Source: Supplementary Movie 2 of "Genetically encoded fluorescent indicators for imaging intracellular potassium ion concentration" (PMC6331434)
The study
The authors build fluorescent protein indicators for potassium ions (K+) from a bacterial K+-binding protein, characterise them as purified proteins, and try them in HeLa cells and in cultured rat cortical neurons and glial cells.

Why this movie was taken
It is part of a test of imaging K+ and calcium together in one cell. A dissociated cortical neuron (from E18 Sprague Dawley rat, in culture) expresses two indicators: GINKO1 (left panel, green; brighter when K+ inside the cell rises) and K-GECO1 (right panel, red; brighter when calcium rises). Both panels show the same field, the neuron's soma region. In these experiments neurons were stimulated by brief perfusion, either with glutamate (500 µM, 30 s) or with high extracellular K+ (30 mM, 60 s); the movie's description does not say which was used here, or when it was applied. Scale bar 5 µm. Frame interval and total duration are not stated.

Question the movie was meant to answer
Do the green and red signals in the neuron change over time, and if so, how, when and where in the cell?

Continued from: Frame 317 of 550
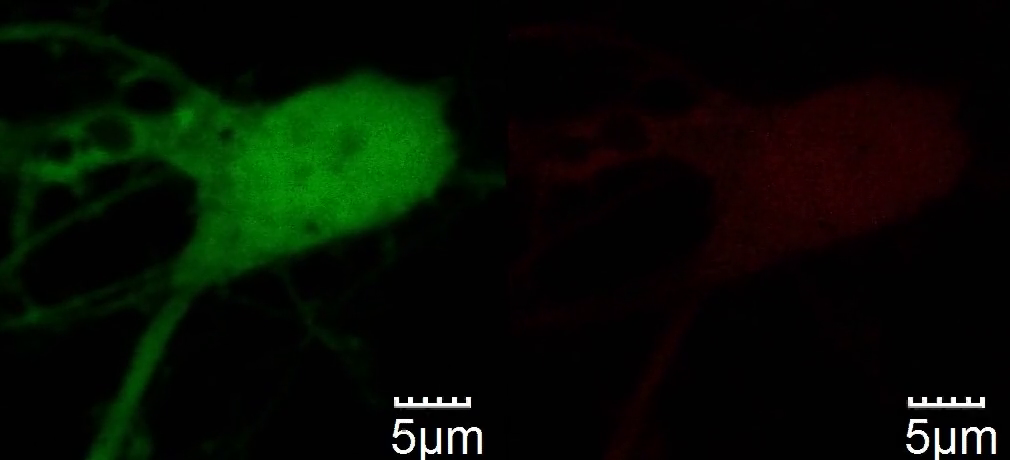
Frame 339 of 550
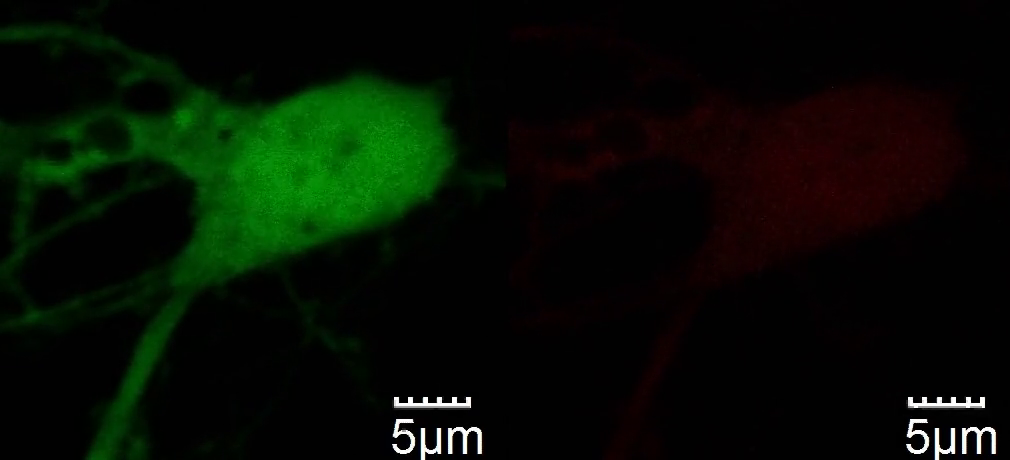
The neuron's K-GECO1 signal fades a little further below its resting level, while its GINKO1 signal creeps up. K-GECO1 dims by roughly a tenth by frame 339 in the soma and thick process, with no rebound, and the soma now barely outshines the small neurites beside its neck. Because it already lies below its level before the stimulus, this loss is more likely bleaching than continued clearance of the calcium load, although calcium settling below an initially raised rest cannot be excluded.

GINKO1 gains a few per cent in the soma, neck, thick process and neurites alike, to about four fifths of its pre-response signal. The neuron therefore still seems to be restoring pH, refilling K+ or both, and acid extruders or the Na+/K+-ATPase would each act over the whole membrane in this even way. The soma keeps its outline and dark spots, and the fine processes remain continuous, so there is no visible sign of delayed swelling or calcium overload.

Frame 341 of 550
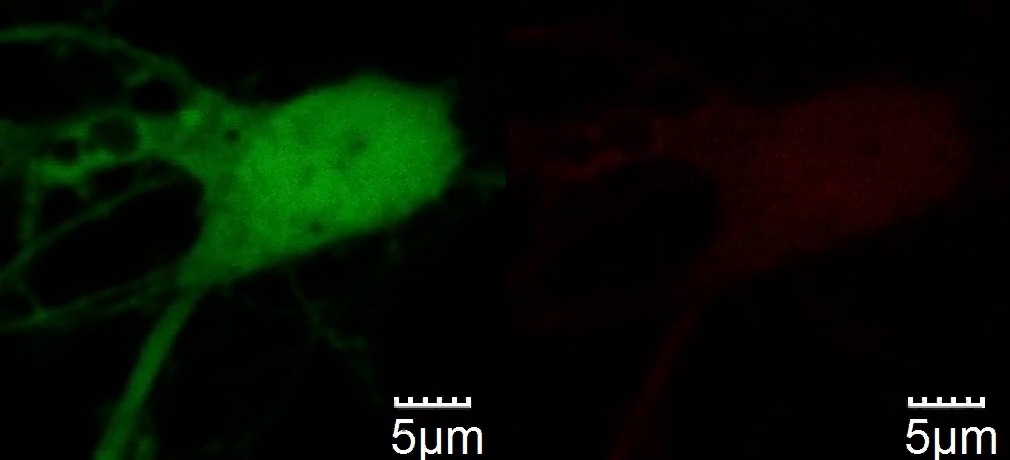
The neuron makes no visible new response over these two frames. K-GECO1 remains faint and diffuse in the soma, neck and processes, with no rise beyond its flicker, so glutamate receptors and voltage-gated calcium channels have not reopened on a large scale. GINKO1 is also steady throughout the cell, although two frames could not reveal its slow recovery.

The soma, its dark spots and the neurites move together by just under half a micrometre, mostly by frame 340, and keep their spacing. As at frame 247, the step reverses a slow slide of the whole cell, so it is probably the stage being re-centred, or less likely a disturbance from perfusion; swelling would push the margins apart, and active motility would not carry every part along equally. If it marks a solution change, the neuron has not yet answered with calcium entry.

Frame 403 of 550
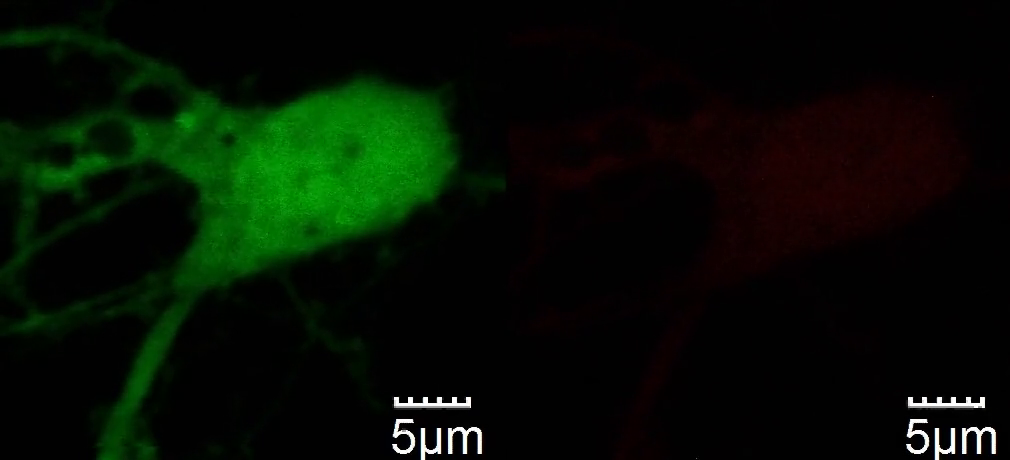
The neuron's GINKO1 signal keeps recovering, while K-GECO1 fades well below its resting level. GINKO1 brightens by nearly a tenth to frame 403 in the soma, neck, thick process and neurites together, reaching about 86% of its pre-response signal. So slow and even a rise fits pH returning to its set point, or a K+ pool being topped up by the Na+/K+-ATPase as the last accumulated Na+ is exported. A change in focus is unlikely to brighten thin neurites and thick soma alike.

K-GECO1 dims gradually and without rebound, in soma, neck and processes together, to about two thirds of its level before the stimulus, and the thick process is now barely visible with this indicator. Calcium clearance alone would have stopped at that level, so bleaching probably explains much of the loss, with a lower resting calcium as an alternative. No calcium rise or GINKO1 fall followed the shift at frame 341, which supports mechanical movement rather than a second effective stimulus. The soma keeps its outline and the neurites stay continuous, without delayed swelling or beading.

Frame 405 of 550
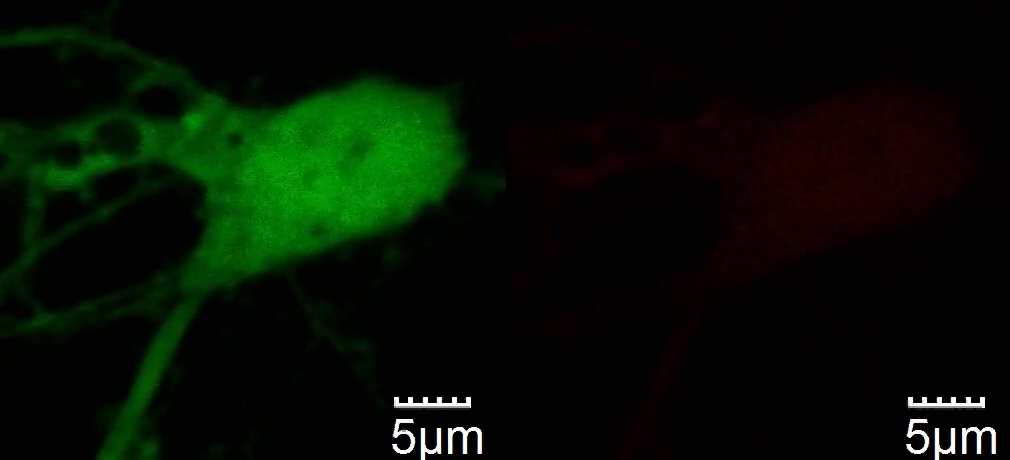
The neuron makes no visible new response over these two frames. K-GECO1 stays faint and diffuse in the soma, neck and processes, with differences no larger than its flicker, so glutamate receptors and voltage-gated calcium channels have not reopened on a large scale. GINKO1 also holds steady throughout the cell, although two frames are too few to reveal its slow recovery or bleaching of either indicator.

The soma, its dark spots, the thick process and the neurites shift together by about half a micrometre, mostly by frame 404, and keep their spacing. As with the shifts at frames 247 and 341, neither of which was followed by a calcium rise, the step reverses a slow slide and has about the same size, so the stage was probably re-centred. Swelling would spread the margins apart, and the neuron shows no such change.

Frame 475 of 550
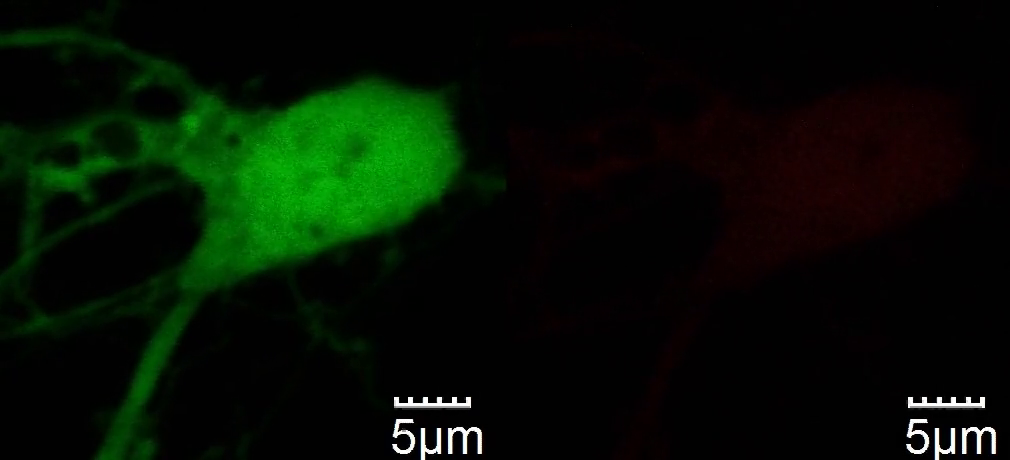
The neuron's soma nearly regains its GINKO1 signal from before the response, while K-GECO1 changes little there. GINKO1 brightens by about a tenth in the rounded soma, partly in a small climb between about frames 452 and 475, and somewhat less in the adjacent peripheral cytoplasm. The thick process and neurites gain only a little, and the neck does not. The rounded region, probably the nucleus, therefore stands out more, and the dark spots within it, probably nucleoli, change shape and sharpen. K+ and protons should equilibrate quickly through nuclear pores, so a small focus change or nuclear movement probably adds to a continuing recovery of pH or K+.

K-GECO1 dims a little by about frame 452 in the soma, then changes no more than its flicker, with somewhat larger losses in the processes and no rebound. It stays well below its resting level before the stimulus, which fits bleaching after calcium has returned to rest. No calcium rise followed the shift at frame 405, so that too was probably mechanical. The soma and neurites remain intact, without swelling or beading.

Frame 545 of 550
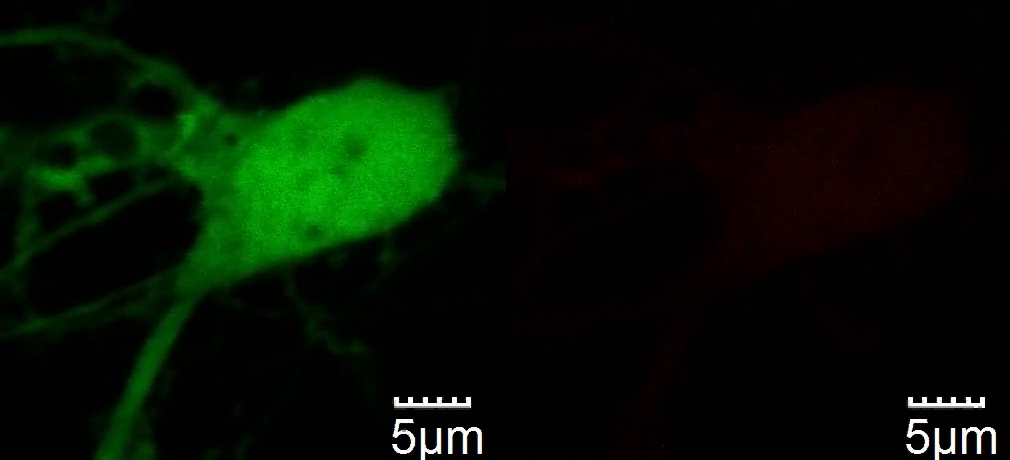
The neuron shows no second calcium response, and its soma is back at the GINKO1 signal it had just before the stimulus. GINKO1 gains a few per cent more in the rounded region that is probably the nucleus and in some neurites, while the peripheral cytoplasm holds and the neck and thick process slip slightly, so the nuclear edge becomes clearer. A K+ or pH change should reach nucleus and cytoplasm together, because both ions cross nuclear pores freely. K-GECO1 outlines the nucleus more strongly as well, so a slow focus drift, a nuclear movement or redistribution of both indicators fits better than a local ion flux. The return of the soma signal suggests that pH and K+ are close to their starting levels, though focus makes the exact value uncertain.

K-GECO1 fades by a further eighth or so in the soma and processes, to about half its level before the stimulus. Bleaching probably dominates this late loss, although calcium below its initial level remains possible. The soma and neurites stay continuous, without swelling or beading.

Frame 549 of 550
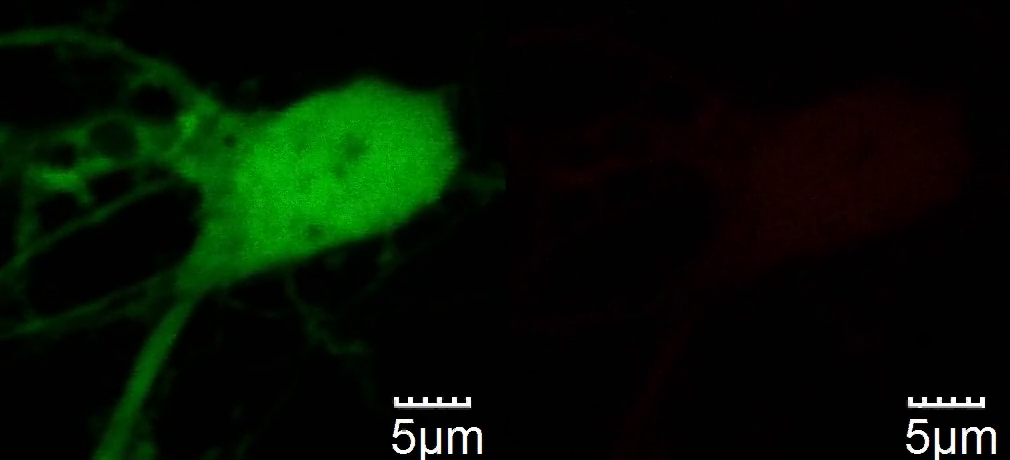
The neuron makes no visible new response over these last four frames. K-GECO1 stays faint and diffuse in the soma, neck and processes, and GINKO1 holds in both the cytoplasm and the rounded region that is probably the nucleus, with differences no larger than flicker.

The movie therefore ends after a single response: calcium rose within a few frames and cleared slowly, with a sharp drop around frames 105-113, while GINKO1 fell more gradually and climbed back over most of the recording. That order fits K+ efflux during depolarisation followed by refilling through the Na+/K+-ATPase, but acidification and its slow reversal fit at least as well, since GINKO1 binds K+ very tightly and is strongly pH-sensitive (PMC9481166). The choice between glutamate and high external K+ therefore stays open. K-GECO1 ends at about half its starting level, so bleaching probably hides the exact resting calcium. The intact soma and continuous neurites suggest that the neuron tolerated the load over this recording.

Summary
A neuron holds K+ high and free calcium low inside, using the Na+/K+-ATPase and calcium pumps and exchangers. Depolarisation lets calcium in and K+ out and loads the cell with acid; pumps and exchangers then restore all three. This neuron rested until about frame 50, apart from an early GINKO1 dimming that was probably photophysical. Calcium then rose abruptly at frame 51, most strongly in the neurites, and filled the soma by frames 52-53, peaking near frames 54-55 at about 4.5 times the resting K-GECO1 signal. GINKO1 began falling by frame 52 and bottomed near frames 93-100 at a little under half its pre-response level. Calcium eased slowly, dropped sharply around frames 105-113, probably as the stimulus washed out, and then declined slowly. GINKO1 turned upward from about frame 104, had regained little more than a third of its loss by frame 201, and kept climbing until the soma was back at its pre-response level near the end. K-GECO1 passed below its resting level around frame 300 and ended at about half of it, so bleaching probably shapes its tail. No second response followed, and the soma kept its size.

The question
Yes, both signals change over time. K-GECO1 rises more than fourfold throughout the neuron at frames 50-55, declines slowly to about frame 105, drops, then fades to the end. GINKO1 falls in soma, thick process and neurites together from frame 52 to about 93-100, then recovers over some 400 frames, fully in the soma and to about 80-95% elsewhere. Frames 49, 55, 98, 115, 205, 403 and 545 show this course. The movie answers when, how and where the signals change, but not what K+ did. Purified GINKO1 half-saturates at 0.42 mM K+ and has a pKa of 7.4 (PMC9481166), so a partial fall of a pool above 100 mM should hardly dim it, whereas acidification would. Strong activity acidifies neurons by up to 0.3 pH units, and the related GINKO2 gave signals in neurons that were probably confounded by this (PMC11178854). A K+ contribution is possible. Because acidification also follows depolarisation by high K+ in neuron-like PC12 cells (PMC4094512), the stimulus stays undecided, and without a frame interval the rates are unknown.

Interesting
At frame 51 the neurites lead the soma in calcium, and at the sharp drop near frame 105 the neurites and thick process fall further than the soma. Entry and export at the plasma membrane, acting faster where there is more membrane per volume, could explain both. I am moderately confident, because line-by-line scanning adds a gradient at frame 51; faster line scans with a nuclear marker would test it.

GINKO1 stops falling just before calcium drops, recovers faster once it has, and then takes far longer to recover than calcium takes to near rest. Slow acid extrusion or Na+/K+-ATPase refilling could do this; the course is clear but the cause is not. A pH sensor and a K+-insensitive GINKO1 mutant, with ouabain, would separate them.

Late on, the probable nucleus stands out more from the cytoplasm with both indicators, most clearly after frame 452. A focus shift is most likely; nuclear movement or redistribution of the indicators is possible, and a lasting K+ difference unlikely. Z-stacks with a nuclear dye and an inert reference protein would decide.

